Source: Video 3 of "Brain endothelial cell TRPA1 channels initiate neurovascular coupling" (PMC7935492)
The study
The authors use mouse brain microvessels, isolated or in the living animal, to test whether TRPA1, a calcium-permeable cation channel, in capillary endothelial cells takes part in controlling local blood flow.

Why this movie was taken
It is part of the calcium imaging of isolated preparations, each a parenchymal arteriole with capillaries still attached, mounted in a pressure myograph chamber. The mouse carries Cdh5-GCaMP8, a calcium sensor expressed only in endothelium (greyscale, brighter when calcium rises). A micropipette placed beside the far ends of the capillaries ejects AITC (30 µM), a TRPA1 activator; the caption says it is applied after 10 s. No blocker is mentioned for this movie. Single panel, widefield epifluorescence, 20x objective, recorded at about 23 frames per second. The printed clock runs from 00:00 to 01:00, most likely min:s. Scale bar 50 µm. Neither the pipette nor the vessel segments are labelled in the two frames supplied.

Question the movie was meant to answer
Does endothelial calcium change after local AITC application, and if so when and where?

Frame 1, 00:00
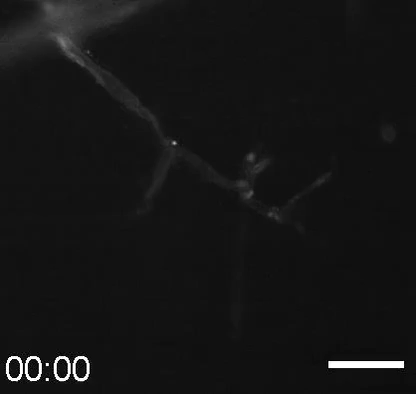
This is a small piece of the brain's blood supply removed from neurons and most surrounding tissue: a parenchymal arteriole with its capillaries attached. Endothelial cells line the whole tree; smooth muscle wraps the arteriole and pericytes sit on capillaries, but only endothelium carries GCaMP8, so the contractile cells are invisible here. In brain, capillary endothelium is known to sense signals from active neurons and relay them upstream cell to cell, relaxing the feeding arteriole. AITC modifies cysteines on TRPA1 and opens it, which should let calcium into endothelial cells near the pipette. The test is whether calcium rises there, and whether any rise stays local or travels toward the arteriole.

AITC is not due until 10 s, so this is the untreated state. Endothelial calcium appears low: the sensor outlines the walls only faintly, and the most distal branches barely stand out from background. The broad, out-of-focus vessel from which the tree arises is probably the arteriole. The in-focus stretch leaving it, roughly 10 µm wide, is then probably the post-arteriole transitional segment, the mural-cell-rich link between capillaries and arteriole (PMC8151290), and the thinner branches beyond the first branch point are capillaries. Small brighter spots at branch points could be local calcium signals, but thicker or overlapping cells, damaged cells or debris would look the same in one frame. Basal GCaMP brightness also depends on expression and focus, so later changes matter more than present differences.

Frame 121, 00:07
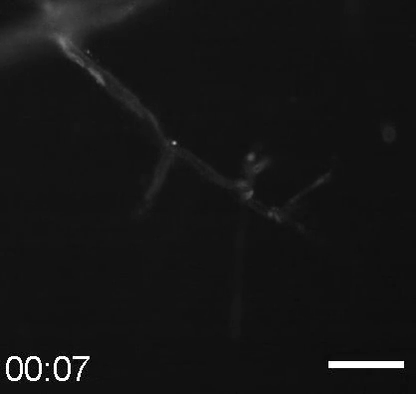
Before AITC is due, calcium already rises spontaneously at the arteriolar end of the endothelium. First, the wall where the tree joins the probable arteriole brightens by about 40% around 3.5 s and fades within 1 to 2 s; it flickers again, more weakly, near 5 to 6 s. Then a strip along one wall of the transitional segment, roughly 35 µm downstream, starts to brighten at about 5 s, is clearly brighter by 6 s and is still up, with small fluctuations, at 7 s. The strip is about 16 µm long and lies lengthwise, like an endothelial cell, so this is probably one cell or part of one. It does not spread visibly to the opposite wall or down the tree. Focus shift is unlikely, because the brightening is confined to these patches and the wall between them hardly changes. In other arteries, unstimulated endothelium produces such events through calcium release from the endoplasmic reticulum or brief channel openings; this movie cannot say which.

The capillary endothelium shows no sustained rise, so the distal baseline is still low. The bright spots at branch points stay steady, which favours static structures over brief calcium signals. Later activity near the arteriole cannot automatically be credited to AITC.

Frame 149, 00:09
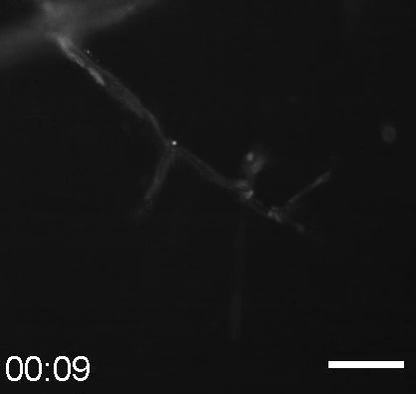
Capillary endothelial calcium still shows no clear rise just before the stated AITC time, so the distal baseline holds. The active cell in the transitional segment stays bright, slightly dimmer by the end, and its signal has not visibly reached neighbouring cells. Calcium there has now stayed up for more than 4 s, fluctuating a little, longer than a single brief channel opening would probably give, which fits sustained or repeated release or entry within that cell.

The short capillary stub at the middle branch point abruptly changes outline at the end of the interval: its forked tip becomes a rounder, hazier shape, while the wall at its base hardly moves. A free capillary end bending or tilting out of focus explains this better than calcium entry, which should brighten the cell without reshaping it. Fluid from the pipette could be pushing it, which would mean ejection starts slightly before 10 s, but the pipette is not visible. Brightness changes in this stub now need caution.

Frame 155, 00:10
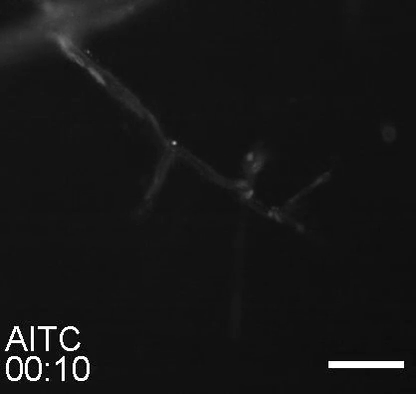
AITC is marked as on from this frame, but the endothelium has not visibly responded. Capillary walls and distal branches keep their faint baseline signal, and the active cell in the transitional segment stays bright without recruiting its neighbours. Only a fraction of a second separates this frame from the last one, so the lack of response says nothing yet about whether these capillary cells have working TRPA1. AITC must first reach the cells and modify the channel's cysteines, and enough calcium must then enter to load GCaMP8.

The short capillary stub still shifts slightly in outline, and the most distal tip looks marginally sharper. The stub's change is probably movement, perhaps from pipette flow; the tip's could be movement or the very start of calcium entry. This frame is therefore the reference for what follows: a drug response should appear as a sustained rise in capillary endothelium that has been quiet until now, without a matching change in shape.

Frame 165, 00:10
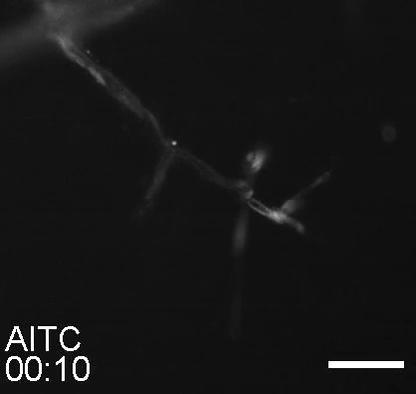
Capillary endothelium at the far end of the tree now raises its calcium, less than a second after AITC is marked on. The most distal tip brightens first, from about 10.1 s, followed by the segment back to the middle branch point, whose two walls become distinct, and the near part of the long side capillary. The short stub joins last. The distal walls brighten without moving, so this is calcium rather than refocusing.

Calcium entry through TRPA1 fits the place and timing, but the onset is fast for a drug that must modify cysteines. The jet could also open mechanosensitive channels, and nothing here separates the two. The staggered order could reflect AITC spreading, cell-to-cell signalling, or different cell sensitivities.

A much weaker rise starts almost together with the tip's in a patch about 15 µm long midway along the transitional segment, some 150 µm upstream. Nothing visible links the two: capillary just upstream of the middle branch point stays at baseline. An electrical signal could cross that gap unseen, but this segment was already spontaneously active nearby, so coincidence is at least as likely. The cell active before AITC hardly changes.

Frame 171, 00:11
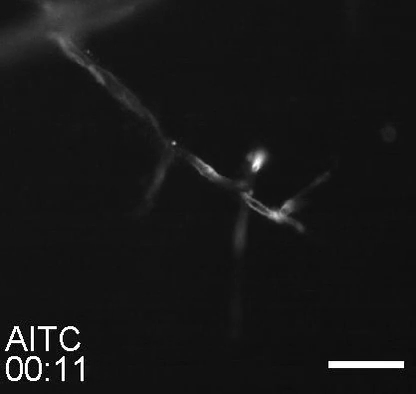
Capillary endothelium upstream of the middle branch point now joins the calcium response, within a fraction of a second. Calcium rises first along one wall partway up this segment, then across its width and along a stretch of about 30 µm, consistent with one endothelial cell or part of one. The wall holds its position, so focus is an unlikely cause. The stub also brightens strongly while keeping its outline, which makes a real calcium rise there more convincing, whereas the distal segment changes little.

The response advances toward the arteriole, but not as a continuous wave: the capillary just upstream of the middle branch point stays dimmer than the newly active stretch. AITC spreading to a more sensitive cell could explain that, as could ATP released by active cells and acting on a neighbour. Calcium released from internal stores may amplify either trigger.

Farther up, the middle of the side branch begins a faint rise and the patch in the transitional segment creeps higher, although the first branch point between them and the active capillary stays quiet. Small calcium rises are therefore scattered ahead of the large response. The probable arteriole shows no clear rise.

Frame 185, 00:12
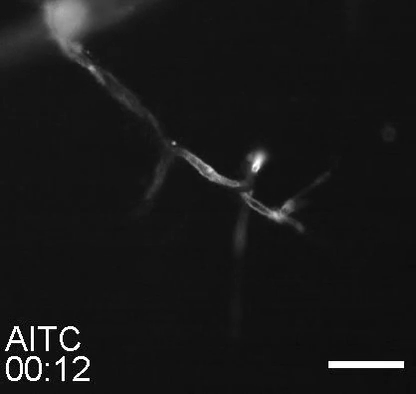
Endothelial calcium now rises strongly at two separate sites within about 0.9 s. In the capillary just upstream of the middle branch point, the active stretch extends both ways to about 50 µm, outlining both walls and filling the previously dim gap. This fits calcium spreading through one cell, then perhaps into a neighbour, by store release or gap junctions.

Meanwhile endothelium of the probable arteriole brightens strongly from about 11.2 s where the tree joins it, followed by the adjoining wall. The roughly 100 µm of vessel in between shows only weak patches, in the side branch and along the transitional segment, and the first branch point stays quiet, so no continuous calcium wave links the sites. A fast electrical signal could cross without visible calcium, but hyperpolarization alone need not raise it here. AITC carried there, or spontaneous activity as seen before AITC, are equally possible.

In related preparations, calcium signals from the capillaries are thought to be converted to a fast hyperpolarizing signal at the transitional segment, which relaxes the arteriole (PMC8151290). Neither voltage nor muscle relaxation is visible here.

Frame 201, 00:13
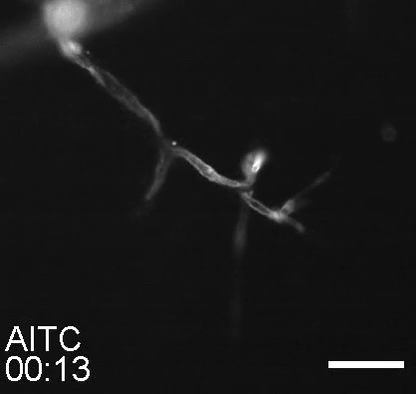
Endothelium on both sides of the first branch point now joins the calcium response, within about 0.6 s. Calcium rises in the side branch and in about 30 µm of vessel just upstream, where one wall sharpens last and most clearly; both hold their position, so this is probably calcium rather than refocusing. The branch point itself stays dim, so the response again skips a stretch.

The distal tip responded nearly 3 s earlier and roughly 120 µm away, giving an average advance of about 40 µm/s for the large rises. That is far slower than electrical conduction along endothelium, and fits stepwise relay, perhaps by released ATP, but AITC drifting upstream would look the same. A single front is doubtful, because the arteriolar end and weak patches farther up rose before these cells did.

Endothelium where the tree joins the probable arteriole brightens further, and the wall just beside it now joins, narrowing the silent gap from both ends. The cell active before AITC stays near its earlier level, while the stretch before the middle branch point fades slightly, suggesting calcium clearance there. The stub fills toward its base, though its tilting makes this less certain.

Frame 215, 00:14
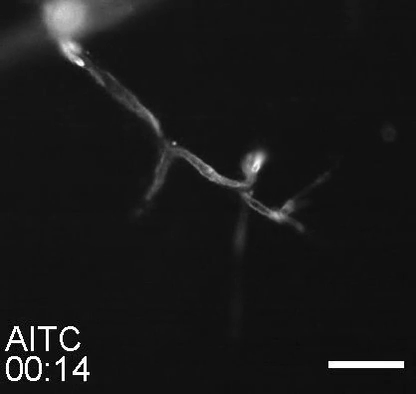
Endothelial calcium now surges at the arteriolar end of the tree, in a compact site just downstream of where the tree joins the probable arteriole. It climbs from modest to intense within about 0.5 s and then holds, in an oval roughly 10 µm long. That steep rise to a plateau could reflect regenerative release from internal stores, perhaps around a thick nuclear region, more than slow loading through TRPA1. The neighbouring cell that was active before AITC does not rise with it, so this is probably a different cell. Activity here has moved from the junction down the tree, opposite to the advance from the capillaries, which argues against one front running upstream.

Around the first branch point, the side branch brightens further and fills back toward the branch point, while its blurred far end becomes faintly visible, so calcium is probably spreading through the rest of this endothelium. The wall just upstream of the branch point also climbs to its plateau. The gap at the branch point narrows. The stretch before the middle branch point dims slightly more, consistent with continuing calcium clearance.

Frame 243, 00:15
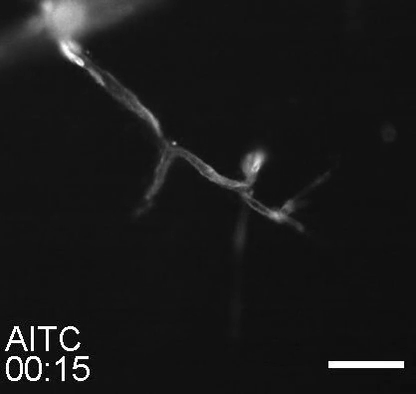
Endothelium around the junction is now the most active part of the tree, and the calcium rise spreads both ways from there. The compact site that surged last fills back along its wall into a continuous strip of about 20 µm, the scale of one elongated endothelial cell, so store release has probably spread through most of that cell. Just downstream, the cell that was spontaneously active before AITC rises again from about 14.5 s, along roughly 15 µm, to above its earlier level. From about 14.8 s, blurred endothelium of the probable arteriole on one side of the junction also brightens, suggesting another cell has joined, although defocus hides its borders. Gap-junction or ATP relay could recruit these neighbours, but arriving AITC remains possible, and so does stronger spontaneous firing in cells already prone to it.

In the side branch, calcium fills the far end, making it nearly continuous, while the first branch point stays comparatively dim. Endothelium before the middle branch point and in the stub dims slightly, so calcium clearance or buffering is probably overtaking entry there even as other cells are still activating.

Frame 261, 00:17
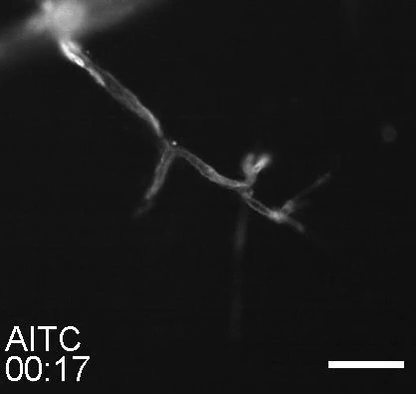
The endothelial response splits: distal cells are in slow decline while cells near the first branch point and the arteriole still gain calcium. In the capillary between the two branch points the signal falls steadily, so pumps are probably outpacing release and entry there. In the side branch it briefly climbs instead, peaking near the branch point at about 16.5 s and some 20 µm farther along about 0.4 s later, which fits a calcium rise moving through that endothelium, although a small tilt could contribute. The cell that was active before AITC reaches its highest level at about 16.6 s, and the newly recruited arteriolar endothelium keeps brightening. The junction strip holds its plateau. The first branch point stays comparatively dim.

From about 16.3 s the stub snaps back toward the forked outline it had before about 9.3 s, and the thin distal branch shifts slightly. These free ends may be relaxing as pipette flow weakens, although the pipette remains unseen and the AITC label stays on. If so, calcium outlasts the mechanical push, which fits bound agonist or slow clearance but does not exclude a mechanical trigger. The stub's brightness change is confounded by its movement.

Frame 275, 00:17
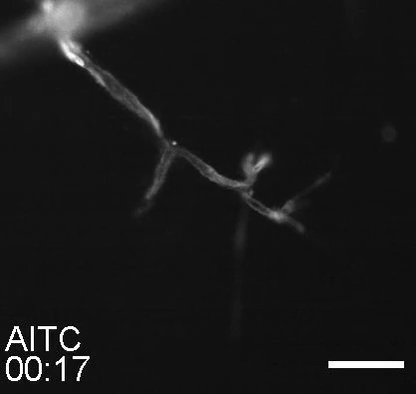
Endothelial calcium keeps declining in most capillaries, but the transitional segment makes one more rise in this interval of under a second. The wall midway between the junction and the first branch point brightens over about 35 µm, peaking near 17.5 s, just as the adjoining cell that was active before AITC starts to dim. That sequence could be calcium passing downstream into a neighbour, or two cells firing independently. Blurred endothelium of the probable arteriole also keeps gaining, while the junction strip itself stays intense. The side branch loses the brief peak it had just reached, and the capillary beyond the first branch point fades a little more. The walls hold their position and the small static spot at the first branch point stays steady, so neither defocus nor bleaching explains this well.

Each cell is therefore probably following its own schedule, set by how much calcium it still admits or releases against how fast its pumps remove it. The stub now keeps its forked outline, so the free end has settled. Its continued brightness fits calcium outlasting any mechanical push, but still does not distinguish lasting TRPA1 activity from slow clearance.

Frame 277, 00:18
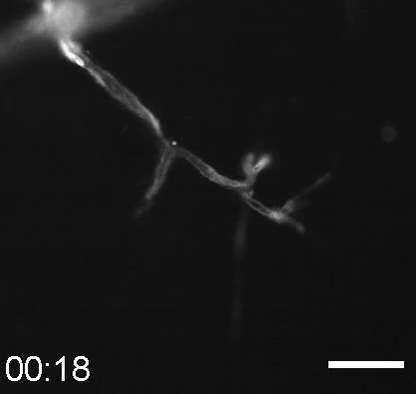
The endothelium does not visibly change as the AITC label disappears, probably marking the end of ejection after 7 to 8 s. Calcium stays raised in the junction strip, side branch and distal capillaries, and no new stretch activates. An unchanged signal over this fraction of a second cannot show that calcium has become independent of the drug: AITC still has to diffuse away, its cysteine modification can outlast its presence, and GCaMP8 lags behind calcium clearance.

What follows is more informative. A prompt fall across the tree would suggest that ongoing drug or flow was holding calcium up, whereas a slow, cell-by-cell decline would fit lingering TRPA1 activity, store release or slow pumping.

The stub settled about 1 s before the label went off and stays still now, so either flow weakened before the label ended or its movement had another cause.

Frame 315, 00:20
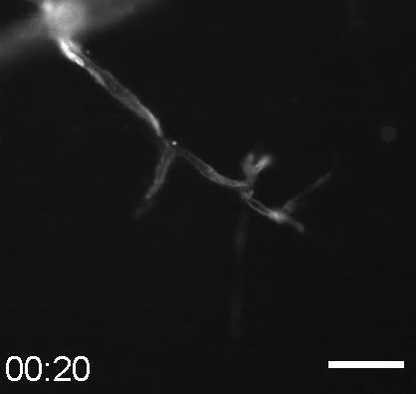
Endothelium at the arteriolar end fires a second strong burst just after the AITC label goes off. From about 18 s a blurred patch of the probable arteriole beside the junction brightens steeply, peaks at about 18.5 s and falls back within 2 s. The junction strip climbs with it to the brightest level of the movie at about 19 s, partly clipped by the display, and the arteriolar endothelium on the other side of the junction peaks at the same time. Such brief peaks, while the capillaries feeding any relay are falling, fit repeated local release or entry more than a new signal arriving from the distal end.

Elsewhere calcium outlasts ejection: there is no abrupt, tree-wide fall. Decline stays slow and uneven. The thin distal branch, especially its base, and the capillary just beyond the first branch point dim most clearly, the side branch dims slightly, and the wall just before the first branch point stays bright. GCaMP8 should report a rapid drop within this time, so sensor lag alone is an unlikely cause of the persistence. Continued entry through modified TRPA1, store release or slow pumping could each sustain it, and leftover AITC is not excluded.

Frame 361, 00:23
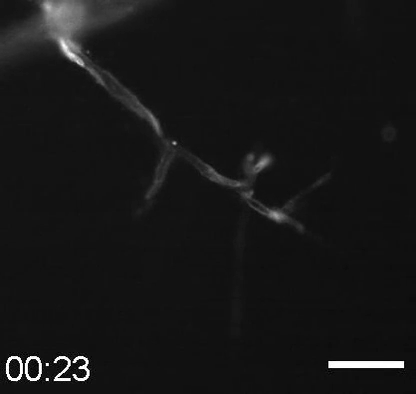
The endothelium is now in a general but slow recovery, about 5 s after the AITC label went off, interrupted by one more brief event near the arteriole. At about 22 s the same arteriolar patch that burst earlier brightens again for under 1 s, together with the cell in the transitional segment that was active before AITC; both then fall below where they began. Two peaks about 4 s apart in one patch suggest repeated calcium release there, though two events cannot establish a rhythm.

Elsewhere no new cell activates. Calcium falls gradually in the side branch, the capillary on both sides of the first branch point and the near part of the long side capillary, as well as at the base of the stub. The wall just before the first branch point, which had held its level, loses about a third of its rise from about 21 s. The junction strip remains the brightest part in focus but is declining too.

Pumps are therefore probably outpacing entry and release in most cells, but only narrowly. Lingering TRPA1 activity, slow store release or residual AITC could each sustain this tail. The static spot at the first branch point stays bright and the vessel walls hold position, so bleaching or defocus is an unlikely main cause.

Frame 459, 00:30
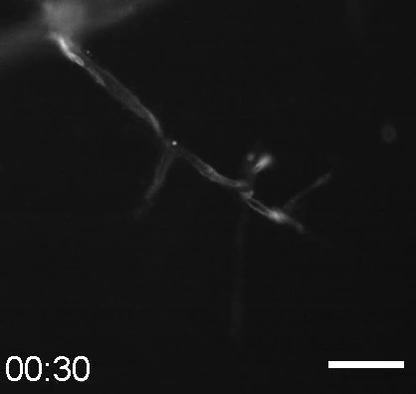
Endothelial calcium keeps recovering slowly about 12 s after the AITC label went off, but unevenly along the tree. It falls gradually in the side branch and in the vessel wall just before the first branch point. The stub's base and one arm also fade, though its tilt makes that less certain. By contrast, the distal segment beyond the middle branch point, which responded first, barely declines, and the capillary just upstream holds a plateau until about 28 to 30 s. Recovery therefore does not follow the order of activation. Capillary cells that probably saw the most AITC may retain more modified, open TRPA1, although slower pumping there could look similar.

The junction strip is still the brightest part in focus but loses nearly half of its remaining rise, and the blurred endothelium beside it fades. Its upstream end behaves differently: the wall at the arteriolar edge brightens to a peak at about 26.5 s and subsides again. Because its signal climbs while the surrounding haze falls, unmasking cannot be the whole explanation, and a brief renewed calcium rise is likely. This is the same wall that flickered before AITC, so the drug need not be the cause. No new capillary stretch activates, so nothing suggests a second wave from the distal end.

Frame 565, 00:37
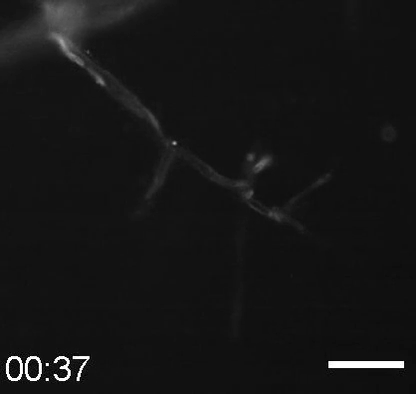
The capillary endothelium that responded first now gives up its plateau quickly. Calcium in the distal segment beyond the middle branch point, which had barely fallen by 30 s, drops from about 31 s and loses most of its remaining rise within some 5 s. Cells between the two branch points go slightly earlier, over about 28 to 35 s, and the stub's bright arm starts slightly later. A long plateau followed by a fairly sharp fall suggests that sustained entry or release stops, with pumps then clearing the cell, rather than slow pumping throughout. That would fit modified TRPA1 closing or desensitizing as AITC washes away, but emptied stores could look similar.

The wall just before the first branch point fades slowly, and the junction strip keeps losing calcium. Yet the wall just downstream of the strip, which had dimmed earlier, brightens again along about 10 µm, gradually from about 33 s. With distal calcium falling, this is more likely a local, renewed release or entry than a relay from the capillaries, and it occurs in the same cell that was active before AITC. Several branches look slightly sharper, so a small focus change may contribute. The rise has not visibly spread.

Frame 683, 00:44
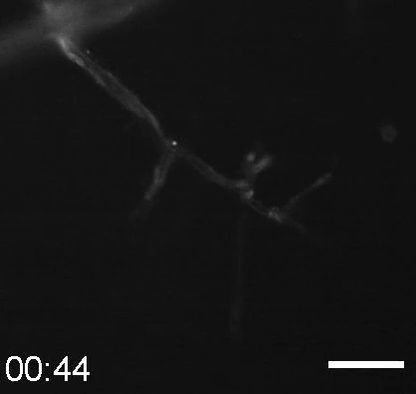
The renewed calcium rise in the wall just downstream of the junction ends without recruiting neighbours. Its bright patch fades over the first 2 to 4 s and has merged into the surrounding wall by 44 s. The event therefore lasted roughly 5 to 8 s and stayed within about 10 µm, which fits a brief local release or entry that pumps then cleared, rather than a second response travelling from the capillaries. The junction strip also keeps losing calcium, including its upstream end beside the probable arteriole, so the cells that held it longest are now recovering.

Distal capillary endothelium continues its slow decline, most clearly in the tip beyond the middle branch point. Against this trend, one wall of the side branch becomes slightly brighter late in the interval. That could be a small local calcium rise, but the stub and the arteriole's edge change in sharpness too, so refocusing is at least as likely.

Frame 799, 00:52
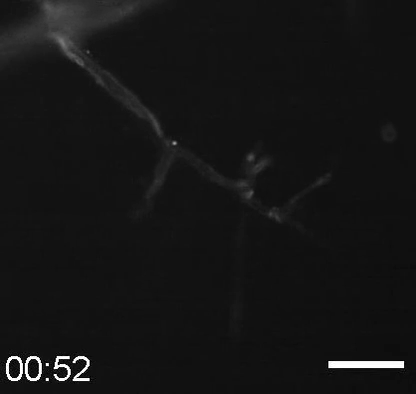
Endothelial calcium keeps settling toward baseline about 34 s after the AITC label went off, but single cells still produce brief local rises. One wall midway between the arteriolar junction and the first branch point begins to brighten near 45 s, is clearest at 46 to 47 s and has mostly faded by 50 s. The rise covers roughly 10 to 15 µm and stays on one side of the vessel, while nearby walls hold position, so a subcellular calcium event is more likely than refocusing. A second, smaller rise follows at about 51 s in the wall just upstream of the first branch point, and is fading by the end of the interval. Both probably reflect brief store release or channel opening that pumps then cleared. Spontaneous activity like that seen before AITC could produce them, as could residual channel activation.

The side-branch wall that had brightened by 44 s fades again by about 47 s, so that rise too was brief, whether calcium or a small tilt. Distal capillaries do not reactivate, so nothing suggests another response travelling toward the arteriole.

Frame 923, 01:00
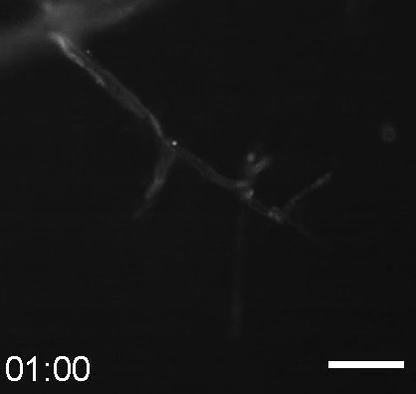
The endothelium ends the movie close to rest, with only small, local calcium activity. The junction strip's upstream end, beside the probable arteriole, brightens again from about 54 s in several short peaks and stays slightly raised at 60 s. Renewed store release or channel opening in part of one cell is likely; this region also flickered before AITC, so the drug need not be the cause. The wall just upstream of the first branch point brightens briefly again, most clearly near 59 s. The side branch brightens along its lower half late in the interval, but its far end also sharpens, so a tilt or focus change may account for it. Distal capillaries stay quiet or fade slightly.

Overall, large calcium rises began within a second of the AITC label in the distal capillaries, then appeared in separate patches up to the arteriolar junction, and outlasted ejection by more than ten seconds. This supports capillary responsiveness, but without a blocker or vehicle jet this movie cannot assign the rise to TRPA1, nor separate cell-to-cell relay from AITC spread. In the study's companion recording of what looks like the same tree, under the TRPA1 blocker HC-030031, AITC leaves the distal capillaries silent while the junction still flickers. That favours TRPA1 for the distal response and a separate, partly spontaneous source near the arteriole.

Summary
The endothelium forms a continuous lining from capillaries through a transitional segment to the arteriole. A TRPA1 activator applied distally should let calcium into capillary cells, which could then recruit neighbours by ATP, gap junctions or store release. Before AITC, capillary calcium was low and steady, but the arteriolar junction flickered at about 3.5 s and one cell just downstream was active from about 5 s. Less than a second after the AITC label appeared at 10 s, calcium rose strongly in the distal capillaries, and weakly in a patch of the transitional segment. It then rose between the branch points from about 11 s and around the first branch point by 13 s. Cells at the arteriolar junction responded separately from about 11.2 s, surged by 14 s, and burst again at 18 to 19 s and, more weakly, at about 22 s. The label went off at 18 s. Calcium then fell unevenly: the distal capillaries held a plateau to about 30 s, then recovered within about 5 s. By 60 s most cells were near baseline, with small local rises continuing near the junction, beside the first branch point and possibly in the side branch.

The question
Yes. The movie clearly shows that endothelial calcium rises after AITC, and when and where. Compared with 00:00, the 00:11 frame shows raised calcium in the distal segment, the stub and the capillary between branch points. By 00:17 it also includes the side branch, the vessel upstream and the arteriolar junction. At 00:23, with the label off, calcium is still raised; by 01:00 it has mostly returned. The movie alone answers the cause only partly: it has no blocker or vehicle jet, and the junction was already active beforehand. The companion recording with HC-030031, apparently on the same tree, shows no distal rise, which favours TRPA1 there. The free capillary ends did not move in it, though, so an equal jet is not proven. Relay between cells and AITC spread also remain unseparated: in the companion dye recording, on another preparation, dye spread about 200 µm upstream of the pipette within a few seconds, close to the length of this tree.

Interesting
1. The large rises advanced in patches, at roughly 40 to 45 µm/s from the distal tip to the first branch point, which stayed dim. The order was not strict: the arteriolar end and weak patches in the transitional segment rose before cells at the first branch point. Related work describes a slow calcium signal over 3 to 5 cells that needs pannexin 1 and P2X receptors (PMC8151290). The pattern is fairly certain, the mechanism here is not. Ejecting a dye with AITC would track drug spread; blocking pannexins, purinergic receptors or gap junctions would test relay.

2. The arteriolar junction was active before AITC, surged, burst again after the label went off, and was active near the end. It and the transitional segment also flickered under HC-030031 in the companion recording. This could be an excitable zone, partly independent of TRPA1, that amplifies signals. Confidence is moderate, from what looks like one preparation. Long unstimulated recordings, store depletion and IP3 receptor block would test it.

3. Recovery did not follow activation order: the distal segment, first to respond, barely declined until about 30 s, then dropped within about 5 s. Lasting TRPA1 modification that then ends could do this, as could stores running down; slow pumping alone fits the late drop poorly. Confidence is moderate, because it is one recording. Adding a TRPA1 blocker or removing external calcium during the plateau would separate entry from slow clearance.

